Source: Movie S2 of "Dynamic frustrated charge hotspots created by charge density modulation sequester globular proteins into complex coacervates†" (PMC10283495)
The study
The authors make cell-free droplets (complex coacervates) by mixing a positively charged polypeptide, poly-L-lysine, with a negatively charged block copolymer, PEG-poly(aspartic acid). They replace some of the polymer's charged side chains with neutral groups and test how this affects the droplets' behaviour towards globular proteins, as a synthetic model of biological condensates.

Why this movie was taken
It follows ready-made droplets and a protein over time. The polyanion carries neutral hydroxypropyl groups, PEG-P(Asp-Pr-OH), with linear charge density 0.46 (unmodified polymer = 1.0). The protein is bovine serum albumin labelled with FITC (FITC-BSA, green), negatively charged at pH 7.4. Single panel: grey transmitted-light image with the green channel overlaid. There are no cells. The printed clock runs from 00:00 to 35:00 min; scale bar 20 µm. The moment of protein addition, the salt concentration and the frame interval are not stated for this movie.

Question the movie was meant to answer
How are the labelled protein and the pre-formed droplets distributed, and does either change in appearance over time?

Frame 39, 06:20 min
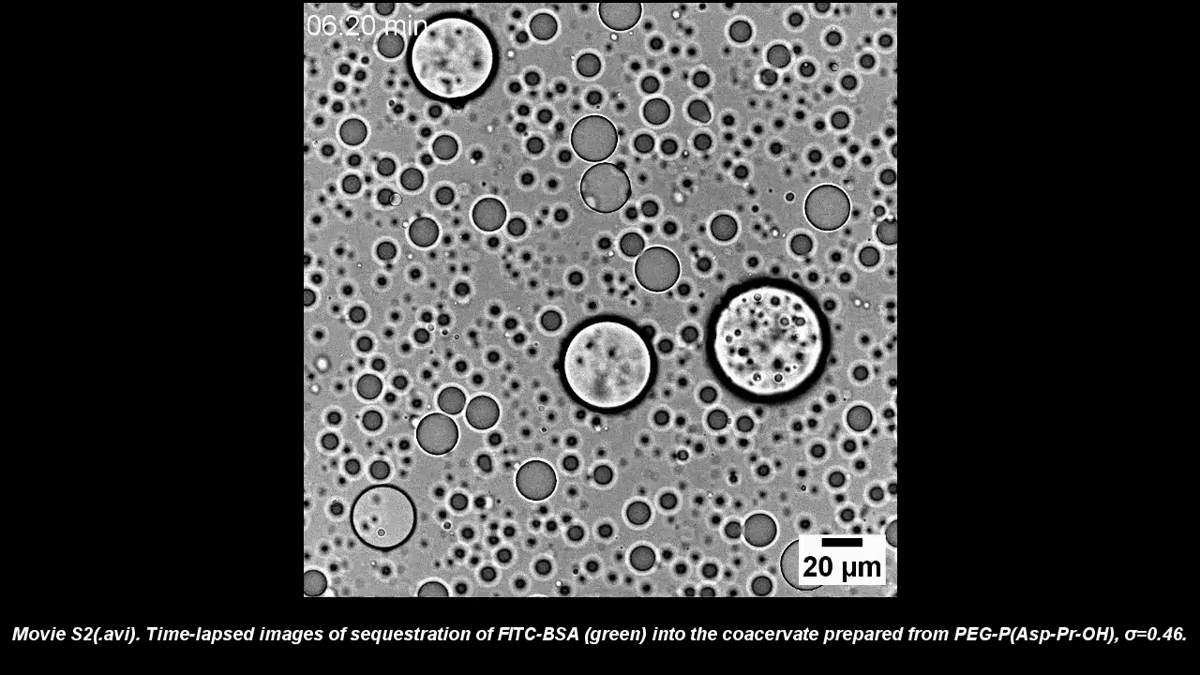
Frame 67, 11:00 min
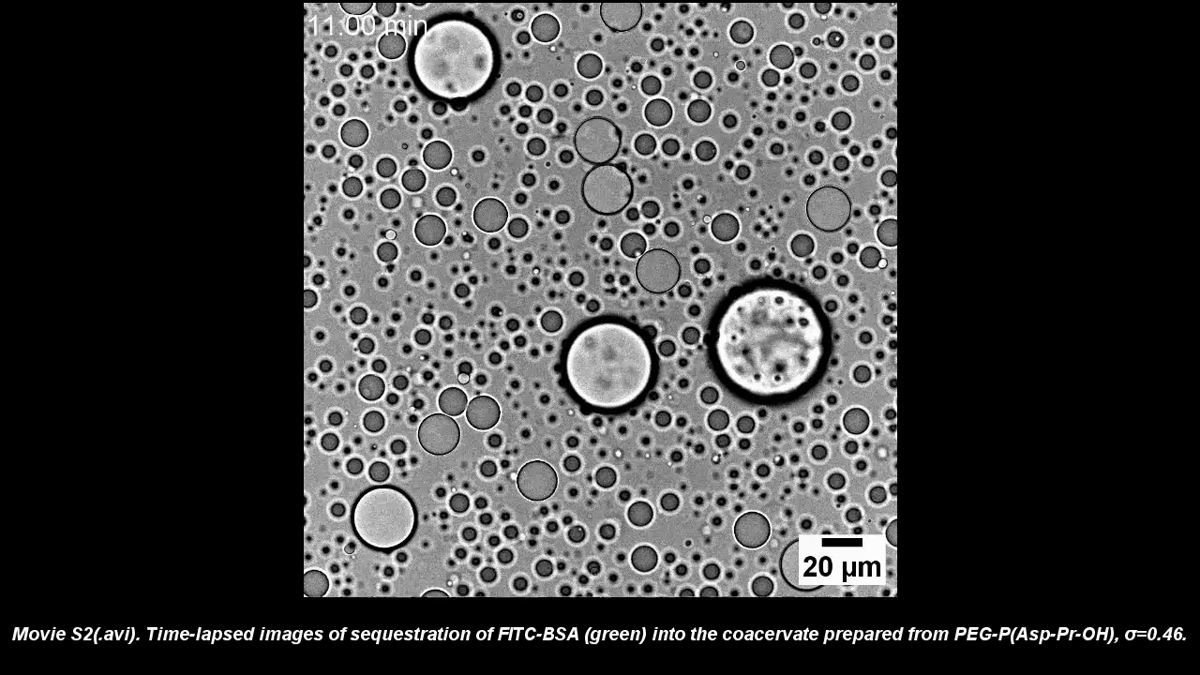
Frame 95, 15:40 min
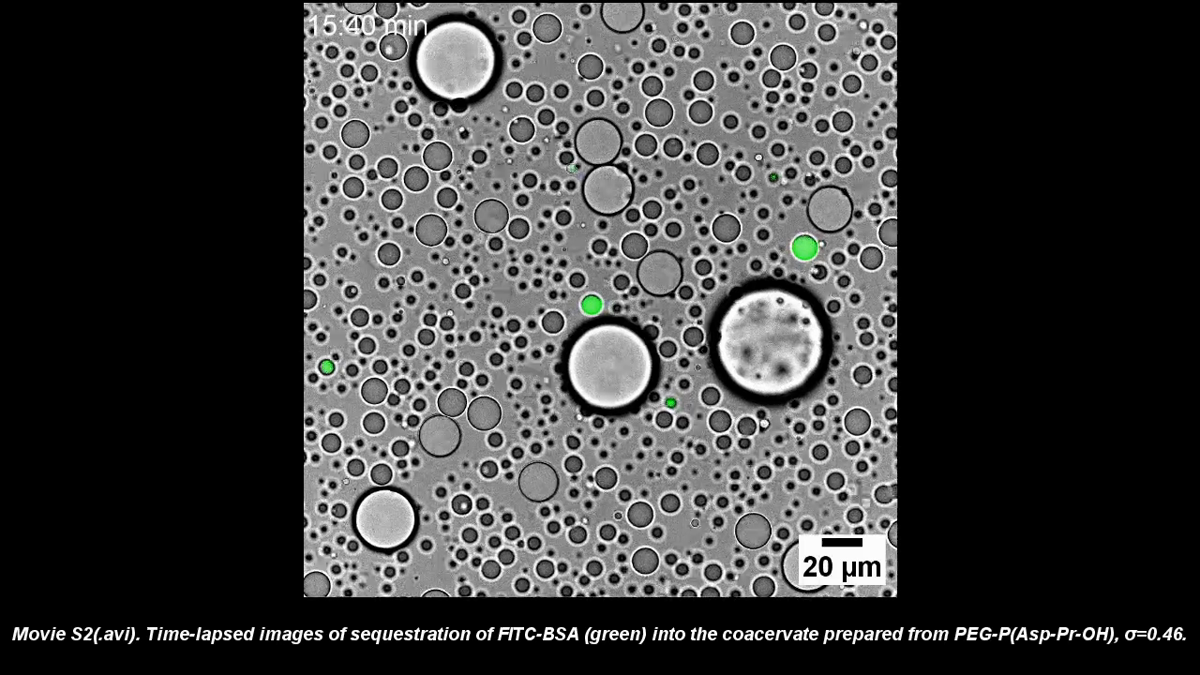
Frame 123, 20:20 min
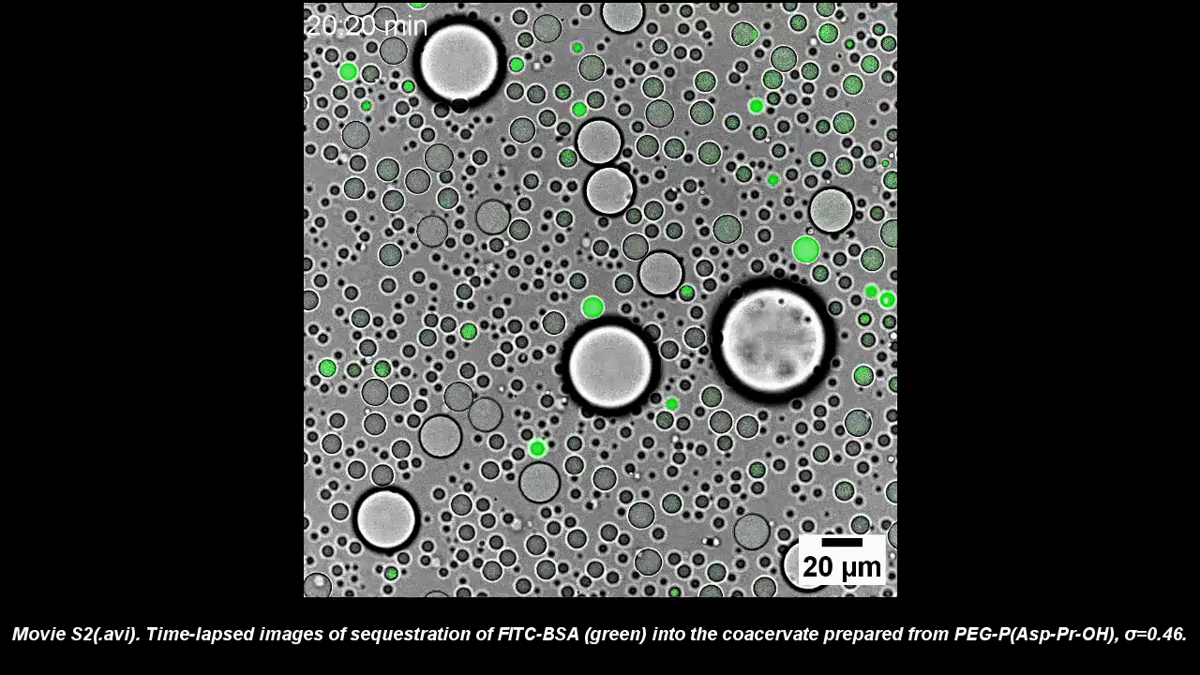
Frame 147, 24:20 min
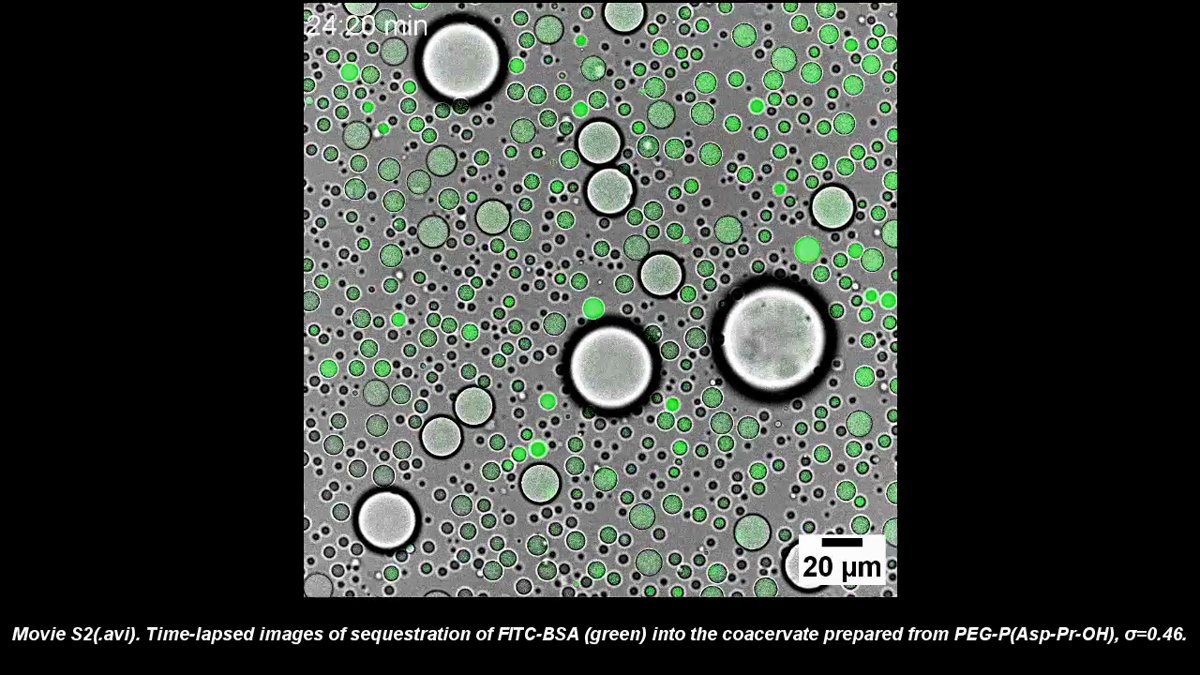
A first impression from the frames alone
Label crosses a freshly fused droplet as a sharp front, not a smooth gradient. The frames show a round outline within about 20 s, yet at 13:00 the lower half is fully labelled and the upper half dark, with a nearly straight boundary. At 14:00 the boundary is higher and slightly ragged, and by 15:00 to 15:40 it reaches the far side. Shape relaxes in seconds while protein needs minutes. Simple diffusion should smear the edge. A steep moving front could mean binding to free lysines (a reaction front), strongly composition-dependent mobility, or briefly distinct BSA-rich and BSA-poor liquids. A display ceiling and a lower cutoff could also sharpen an ordinary gradient, so the front shape is suggestive only. The one-sided label after the 16:20 to 17:00 fusion shows the slow spread recurs.

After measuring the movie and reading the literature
Slow protein mixing in merged droplets; sharpness unresolved
After a protein-filled droplet merges with an empty one and rounds up within 20 seconds, the protein takes minutes to reach the far side, but the movie's green is clipped at a maximum, so it cannot show whether the moving edge is truly sharp or is the faint tail of a broad, ordinary gradient.

The test that would decide this, unclipped fluorescence profiles, cannot be run on the published file, and the model comparison I could run did not favour my preferred explanation.

What is seen: a loaded droplet settles beside an empty one, merges and is round within one 20 s interval, yet its protein needs about three more minutes to reach the far side. A straight moving boundary is clear in 2 of 3 fusions examined; the third has only a thin dark rim on the far side. In the first, the boundary advances about 9 pixels (4.6 um) in 140 s. The first reader's description is right.

What cannot be read is its sharpness. The overlay is clipped: filled areas have nearly the same green value whatever the grey beneath, and the droplet is still clipped near the end. The loaded droplet made up about 21% of the product, so, if it supplied all the label, it was at least five times brighter than the ceiling and the viewer sees only the low tail of the distribution.

Ordinary diffusion in a sphere, with one coefficient of about 0.03 um2/s and the same clipping, gives a moving edge of about the observed position and width in the first fusion, although the underlying gradient is 6 to 13 pixels wide. A sharp picture therefore does not require a sharp front. Strong self-sharpening fits that event worse.

Against this: a simple constant-speed, fixed-width front fits the first fusion slightly better with fewer parameters (rms 5.1 against 5.8), and a square-root-of-time front fits the second better than diffusion does (8.5 against 11.4). Diffusion needs a donor 10-50 times over the ceiling, which was not measured, and one coefficient did not carry over to the second fusion. Early flow, visible as a turning boundary, may explain part of this. The two events disagree on the advance law, so neither supports a particular mechanism.

The paper plots slow BSA and similarly slow polylysine recovery in BSA-loaded coacervate of this composition, which makes slow mixing after fast rounding expected; it does not describe the fusions. The nearest opened paper reports labelled BSA cargos mixing within minutes of coacervate coalescence, and another fits constant-coefficient diffusion inside polylysine droplets.

Conclusion: slow mixing is real and of a known kind. Whether a steep front exists is unresolved; clipping plus diffusion is the likelier account, not a demonstrated one.

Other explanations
(a) Mobility that depends on local loading (self-sharpening). Event 1: D proportional to c gives rms 9.8, c^0.5 gives 6.45, constant 5.81; free exponential D(c) 5.87 against 5.86. Event 2: 11.9, 13.4, 11.4 (few starts), so event 2 does not discriminate. A mild form is not excluded; about 15%. (b) Reaction front with fixed binding sites: a fixed-width front describes both events better than diffusion does, which counts for it; the frame-79 toe and net widening in event 1 count against; about 12%. (c) Two transient liquids: no obvious interface in the grey channel across the green boundary, only a 10-25 level drop confounded by colour coding; about 2%. (d) Residual flow: boundary turns from slanted to straight between frames 75 and 77, and event 2 is already 3 px ahead at its first post-fusion frame, so flow may set the start and spoil the event 2 fit; contributes rather than replaces. (e) Uptake from bulk or focus change: does not explain filling from the contact side; later uptake may add label; about 6% with others.

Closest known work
Nearest: PMC11338219 (opened; Sci Adv 2024): PDDA-ATP coacervates carrying two differently labelled BSA cargos coalesce and mix cargo within minutes; same kind of event, other polymers, no spatial profile or front in the passages read. PMC10283495 (source, opened): same BSA and coacervate, slow BSA and PLL recovery by FRAP; no fusion mixing described. PMC8580480 (opened; eLife 2021): constant-coefficient diffusion fits profiles in bleached polylysine coacervates and PGL-3 condensates; D 0.009-0.070 um2/s in PGL-3 but 5.65 in CMD/polylysine. PMC8514506 (abstract opening only): fusion and shear relaxation. Left as new: only the time-resolved one-sided filling in this particular BSA coacervate; the sharp front is not established. 8 searches of titles and abstracts found no report of such a front.

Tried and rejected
Advance law as a test of mechanism: rejected, since constant speed wins in event 1 and square root in event 2 and clipped diffusion in a sphere is itself near-linear. My earlier reading that diffusion is the better-fitting account: withdrawn after the low-parameter comparison. Later dimming of the fused droplet to measure its true brightness: still clipped at frame 205. Constant D with weak clipping (gain 150-600): rms 74-18. Event 2 with a smaller loaded share (30-40%): worse, 14.4 and 12.6. Event 3 fill fraction: mask excluded the rim and read 100% while a thin crescent is visible. Droplet at about (534,448): brief uneven label at frame 101 only. Other movies as controls: no comparable event seen.

